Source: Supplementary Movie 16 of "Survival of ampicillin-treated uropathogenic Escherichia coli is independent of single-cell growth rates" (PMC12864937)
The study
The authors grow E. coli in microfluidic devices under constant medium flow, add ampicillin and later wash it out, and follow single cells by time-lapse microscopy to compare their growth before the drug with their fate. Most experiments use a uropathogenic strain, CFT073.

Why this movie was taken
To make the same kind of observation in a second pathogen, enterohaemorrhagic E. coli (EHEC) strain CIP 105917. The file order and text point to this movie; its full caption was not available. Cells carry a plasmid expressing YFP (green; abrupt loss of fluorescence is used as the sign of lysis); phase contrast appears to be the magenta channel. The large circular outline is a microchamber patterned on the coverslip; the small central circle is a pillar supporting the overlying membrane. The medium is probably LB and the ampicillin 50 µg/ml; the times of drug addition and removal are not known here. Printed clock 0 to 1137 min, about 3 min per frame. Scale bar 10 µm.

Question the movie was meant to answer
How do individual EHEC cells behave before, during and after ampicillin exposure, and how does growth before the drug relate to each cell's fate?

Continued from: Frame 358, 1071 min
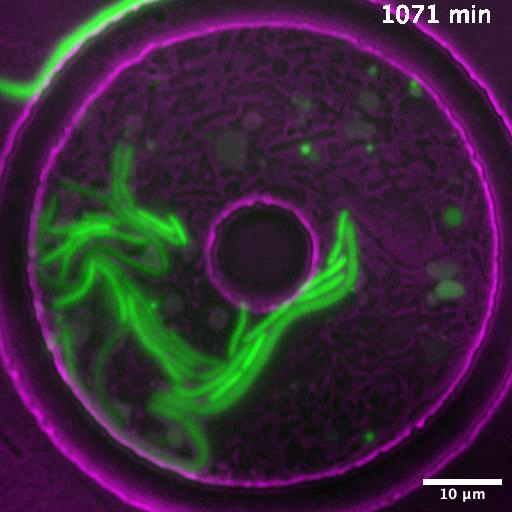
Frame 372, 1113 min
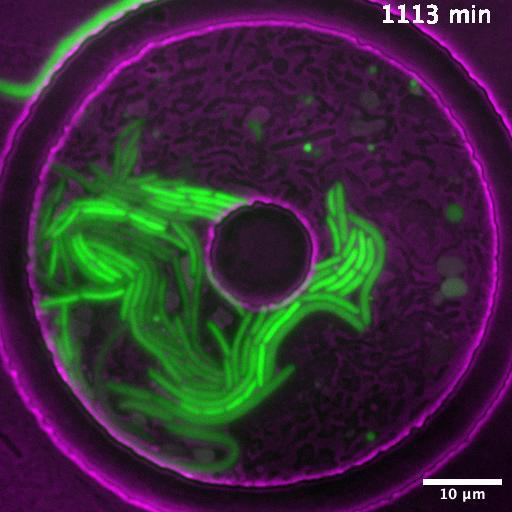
The recovered EHEC lineage is now expanding as a dividing microcolony, with elongation and septation running together in most cells. Its projected area rises about 1.5-fold in 42 min, an underestimate because the softer focus at 1071 min inflates the start; from 1089 to 1113 min, in sharper focus, it grows with a doubling time near 50 min, close to the pre-drug rate. Dark gaps between rods of roughly 4 to 6 µm show completed or near-complete septa from 1086 min onward. Recovery of division is still uneven: a dim filament beside the pillar extends well past 10 µm with no resolved septum, and another loops along the chamber wall.

Growth now builds mechanical stress. One sheaf meets the pillar by about 1086 to 1092 min, the diagonal bundle buckles into an S, and the cells beyond the pillar splay into a fan. These intact walls bend without visible bulging or bursting.

The large dim body above the pillar disappears between 1092 and 1098 min, with a smaller irregular patch appearing nearby, probably its collapsed remnant. Even late persistence of YFP was therefore not recovery.

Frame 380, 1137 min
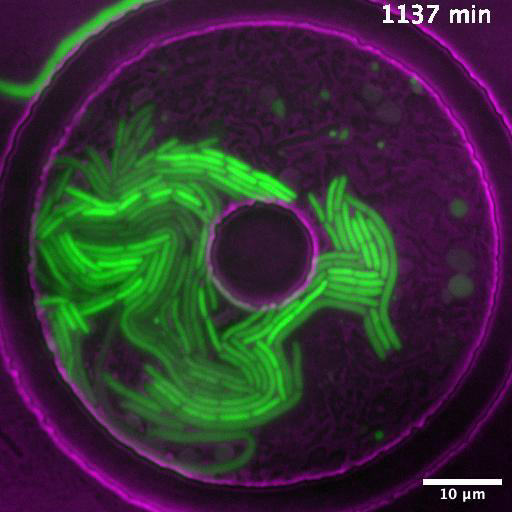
The recovered EHEC lineage keeps growing at close to its pre-drug pace, and confinement now shapes the microcolony. The leading sheaf slides about 6 µm over the top of the pillar in 24 min, while the cells on the far side thicken into crossing patches of aligned rods. Elongating cells caught between pillar and chamber wall fold the S-shaped bundle into a tight hairpin and close most of the gaps. No recovered cell visibly bulges or bursts in this interval, so the rebuilt walls withstand this bending. New breaks split bright filaments beside the pillar, but the dim looping filament lengthens without a resolved septum, so division still lags in some cells.

Ghosts and spheres above the pillar shift outward, probably pushed by the advancing cells, and none regains rod form.

All visible regrowth in the chamber thus appears to come from one survivor, the arrowed cell. Its ancestors divided about every 37 min before ampicillin, so it was not a slow or dormant cell beforehand; it arrested only after the drug arrived. A single case cannot say whether growth rate changes the chance of survival.

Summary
E. coli grows by inserting crosslinked peptidoglycan under turgor. Ampicillin blocks the crosslinking, and continued hydrolase cutting then probably weakens the wall. These EHEC cells grew from a few rods to a nearly full chamber, doubling in roughly 40-60 min until the AMP label appeared (288-294 min). Growth continued briefly, then most cells lost YFP and became ghosts, largely by 330-360 min. Some damaged cells persisted as YFP-retaining rounded bodies, several of which enlarged for hours. One filament elongated slowly before lysing between 504 and 510 min. The label ended at 552-558 min, but bodies and growth-arrested rods kept failing long afterwards. One rod, marked by an arrow from 12 min onward, divided about every 37 min before the drug, stopped lengthening at about 3-4 µm by 340 min, dimmed without bursting, and elongated again from about 711 min, after a lag near 2.5 h. Its apparent descendants first grew as wide, rarely dividing filaments (to 954 min), and two of them lysed (858-864 and 954-963 min). The rest divided repeatedly from about 972-1014 min and by 1137 min formed a dense microcolony growing near the pre-drug rate.

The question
Behaviour is clear: exponential growth before the drug (0-288 min), mass lysis with a minority of rounded or arrested cells during it (321-522 min), continued losses after it (585-759 min) and rare recovery (711-1137 min). The link between earlier growth and fate is answered for one cell. The survivor was an actively growing, dividing rod up to and just after ampicillin arrival, so survival here did not require dormancy beforehand; it arrested growth under the drug. Growing E. coli can survive ampicillin this way in other work too [PMC12074638]. Its identity rests on the arrow between about 510 and 690 min, when haze hides it, so a persistent rod is likely rather than certain. Fast growth did not protect in general, since most growing cells lysed within about one doubling. A stubby cell that did not grow before the drug (about 2.8 µm from 135 to 276 min) was lost from view, so the fate of non-growing cells is not shown, and one survivor cannot give a probability.

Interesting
1. Wall-damaged bodies enlarged without obvious dimming (right of the pillar, 378-579 min). They may be L-form-like and still synthesising protein; I am moderately sure, since flattening or fusion could contribute. A translation inhibitor, membrane dye and fluorescent D-amino acids, ideally with volume imaging, would test this. None visibly regained rod form.

2. A rod with no measurable growth kept its YFP for over two hours after the label ended, then extruded a mid-cell bud (687-735 min). Arrest may delay rather than prevent failure, perhaps at a weakened septal site. The event is clear, its cause uncertain. Labelled FtsZ and amidase mutants, with Bocillin labelling of active penicillin-binding proteins, could test it.

3. The recovering lineage elongated well before it divided freely, its rods narrowed later (807-1071 min), and two relatives lysed 5 to 7 h after washout, one with a swollen pole. Septation may lag through residual PBP3 inhibition or SOS induction, and inherited damaged wall may explain the late lysis. I am confident of the sequence but not the mechanism. A sulA reporter, FtsZ and nucleoid imaging, a sulA deletion and pulse-labelled wall would separate these.

